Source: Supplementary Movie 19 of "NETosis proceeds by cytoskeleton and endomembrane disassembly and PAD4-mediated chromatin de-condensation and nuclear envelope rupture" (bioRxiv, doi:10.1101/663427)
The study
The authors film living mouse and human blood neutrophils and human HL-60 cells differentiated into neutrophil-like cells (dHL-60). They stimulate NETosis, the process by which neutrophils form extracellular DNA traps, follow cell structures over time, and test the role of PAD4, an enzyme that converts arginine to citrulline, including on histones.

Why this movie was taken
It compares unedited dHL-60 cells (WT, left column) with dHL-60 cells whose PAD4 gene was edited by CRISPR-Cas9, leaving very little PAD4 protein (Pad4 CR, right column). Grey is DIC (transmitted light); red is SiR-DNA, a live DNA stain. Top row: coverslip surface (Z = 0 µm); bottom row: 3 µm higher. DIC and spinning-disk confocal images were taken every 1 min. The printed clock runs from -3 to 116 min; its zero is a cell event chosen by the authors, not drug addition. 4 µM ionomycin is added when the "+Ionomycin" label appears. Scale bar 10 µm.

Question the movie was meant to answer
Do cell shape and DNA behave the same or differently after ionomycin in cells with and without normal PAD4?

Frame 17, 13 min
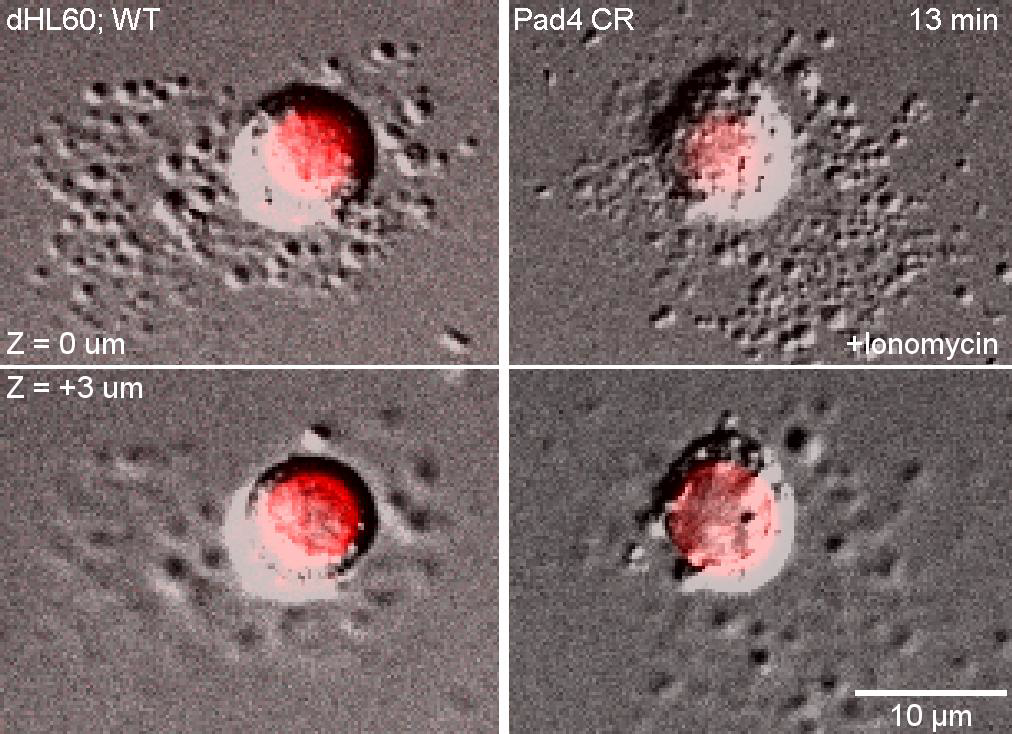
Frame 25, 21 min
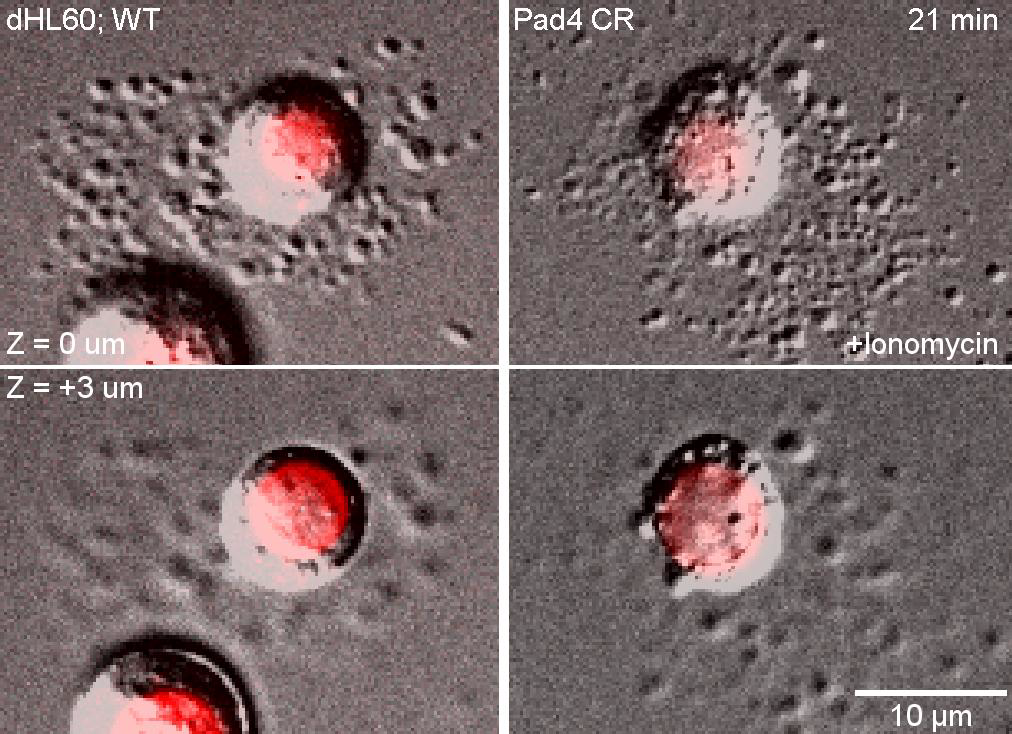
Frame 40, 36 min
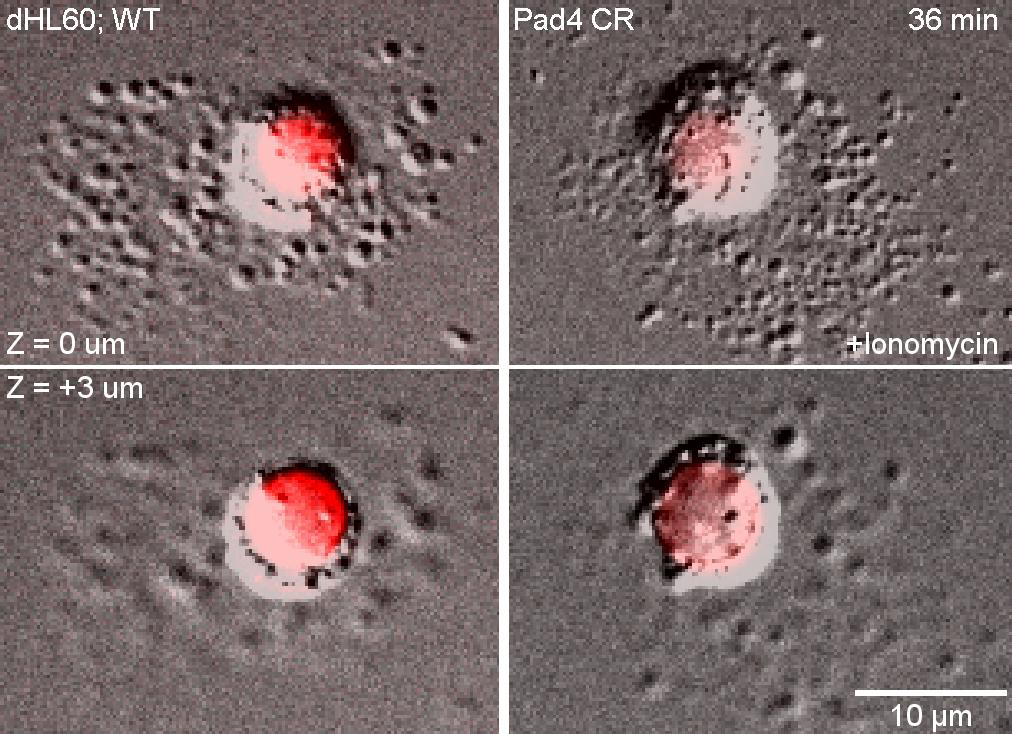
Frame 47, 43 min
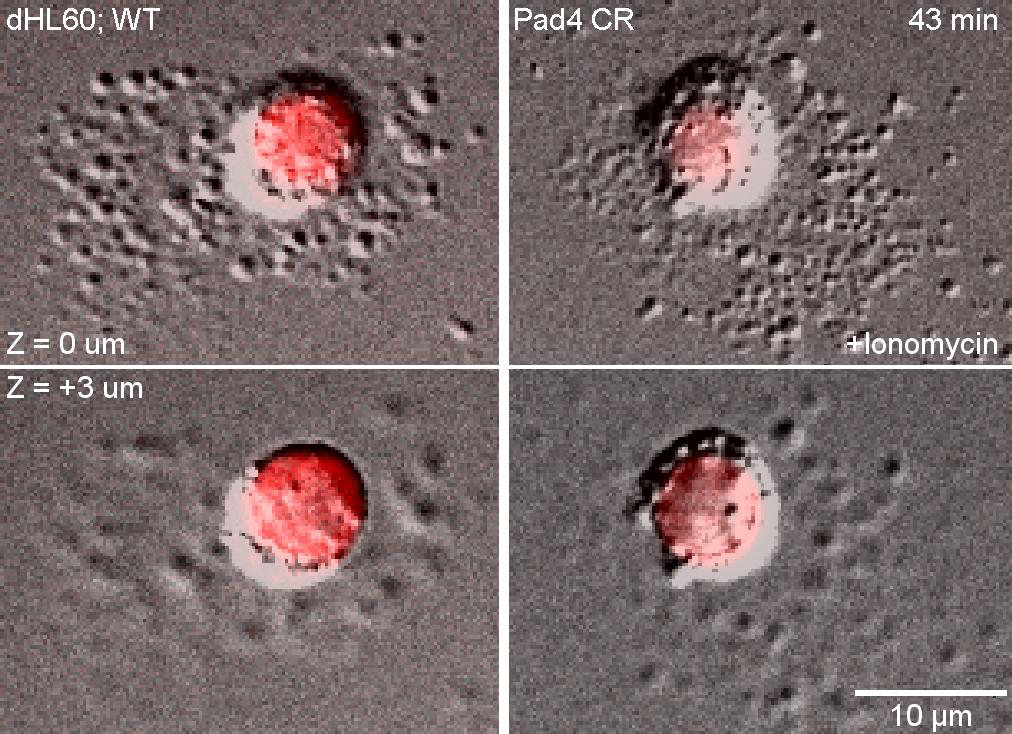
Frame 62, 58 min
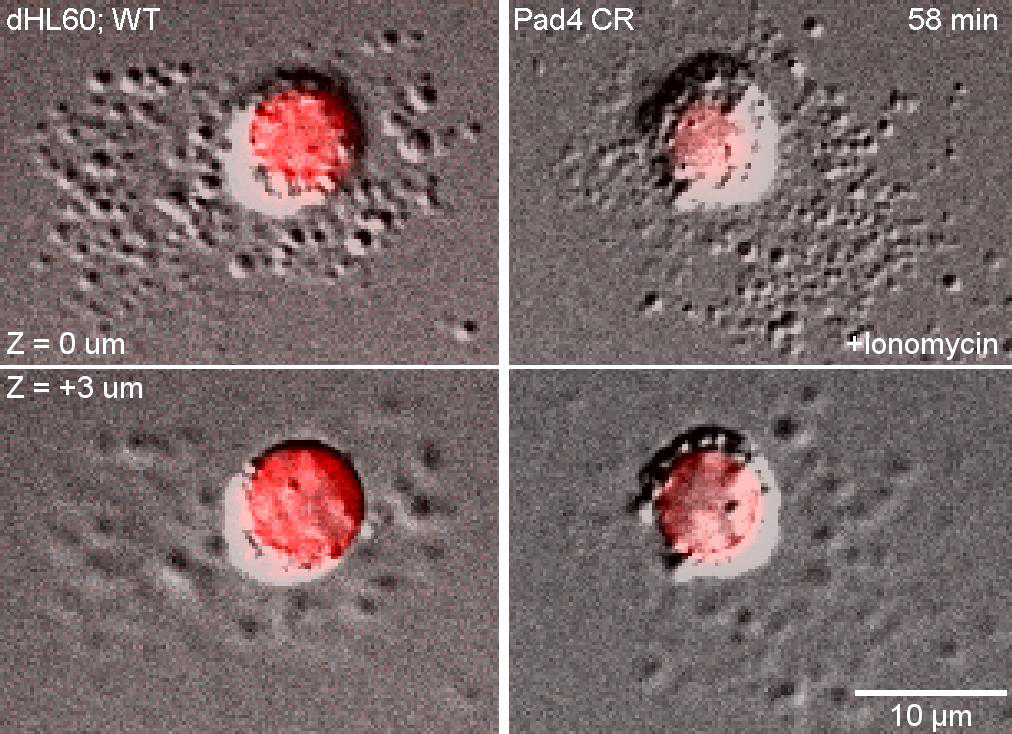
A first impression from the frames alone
A cell that had already collapsed swells and becomes smooth again as chromatin expands. Seen: the WT body shrank and roughened by 25 min. By 42-43 min it regained about a fifth of its area and a smooth round margin, in step with SiR-DNA widening. Inference: a remnant thought to be leaky can still be inflated. Either the membrane is permeable to small molecules but retains large ones, it has resealed, or the chromatin gel itself pushes the boundary outward. Each option gives a different force source for NET release.

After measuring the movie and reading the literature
Crumpled dying neutrophil-like cell rounds as DNA expands
In two of two filmed cells where the rim first faded and crumpled and the DNA then filled the cell, the cell edge became round and smooth again within about two minutes, although the size gain is small and partly a change in visibility, and what pushes the edge out was not tested.

The cause is untested: the two cells that show this effect carry no tracer or membrane marker, and only two planes were filmed.

A wild-type neutrophil-like cell rounds up after ionomycin. At about 24-26 min its rim loses contrast, roughens and seems to shrink. At 41-42 min the DNA, until then a compact ball, spreads to the cell edge, and the body becomes round and smooth. The stringent outline rises from 59.7 to 70.9 µm² at +3 µm, a jump well beyond other frame-to-frame changes; the PAD4-edited cell does not jump. The first reader's observation stands.

The size is less certain. With sensitive edges the gain is 7-11%, and at the coverslip it is clear only at the stringent threshold. The upper-right edge moves out by about 1.3 µm while the lower left recedes by about 0.65 µm, so some of the change may be shift or redistribution. The body does not clearly exceed its pre-collapse outline. How much of the initial collapse is fading rather than shrinkage I could not resolve.

The same order occurs in Movie 3: rim fades, margin crumples, DNA fills the cell, margin rounds, although the measured gain is only 2-5% except with the noisy stringent edge. Movie 1 shows that same cell, so the count is two of two dHL60 cells with rim loss before DNA filling. In Movie 13, without prior collapse, the membrane-marked area stays at 157 then 156 µm² and later declines. A mouse neutrophil in Movie 1, whose DNA was already partly spread, looks smaller as DNA fills it. That speaks against any general rule.

The best reading is that released chromatin presses a slackened envelope taut, at about even odds. A contrast effect, osmotic inflation and redistribution remain open. The paper's own tracers enter on average at about 19 (0.6 kDa), 27 (10 kDa) and 49 min (70 kDa), with wide spread, so at 42 min this cell may have admitted small but not large molecules. Resealing has no support.

The paper marks the 43 min frame of this cell as DNA release but its figure omits the collapsed stage; the passages I read do not mention re-rounding. Neubert and colleagues already showed swelling chromatin rounding neutrophils before rupture, with pressures of 100-200 Pa. What remains new is rounding after the rim had faded and crumpled, in two cells.

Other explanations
(1) Mainly a contrast effect, with the membrane barely moving. For: gain falls from 19% to 7-11% at sensitive thresholds; faint outer ring at frames 29-30. Against: upper-right edge visibly indents by frames 43-45 and its sensitive radius moves out by about 1.3 µm. How much of the initial collapse is fading is unresolved: the sensitive outline also falls there (91 to 77 at level 20), confounded by objects touching the cell. About 0.25.
(2) Colloid-osmotic re-inflation behind a membrane that retains large molecules. For: 70 kDa dextran enters at 49±32 min on average, so it may be excluded at 42 min; released chromatin could add Donnan pressure. Against: recovery within about two minutes of DNA release, then flat. About 0.12.
(3) Flattening, rolling or redistribution at constant volume. For: one-sided regrowth with recession at lower left; height unknown. Against: net gain in both planes at level 50. About 0.1.
(4) Membrane resealing. No evidence; the authors' dextran traces rise and stay up (Fig. 4E, G). Under 0.03.
(5) Focus or stage shift: disfavoured by registration and the persistence of the change.

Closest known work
PMC6138659 (Neubert 2018; relevant passages opened) is nearest: chromatin expands to the membrane, neutrophils round up and regain the height of unstimulated cells, press with 100-200 Pa on an AFM cantilever, and the authors attribute rounding and rupture to entropic chromatin swelling. Same: rounding as chromatin reaches the edge. Left as new: rounding of a cell whose rim had already faded and crumpled, 2 dHL60 cells; not mentioned in the passages read. Source preprint 10.1101/663427 (opened): describes permeabilisation and DNA release, not their effect on body shape in the passages read. PMC10418979, PMC10486724 and PMC10657445: search listings only, not opened.

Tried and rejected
A single-threshold outline as the sole measure (follows contrast and exaggerates the dip). Low thresholds at Z=0 (merge with shed vesicles, show no clear step). SiR-DNA total intensity (DIC clipping). Movie 13 area at frames 21-24 (touching neighbour) and from frame 35 (segmentation fails after rupture). Drift as the cause. A claim that the collapse is mostly fading was dropped: the sensitive outline also falls at that moment. Four literature searches found no closer case.

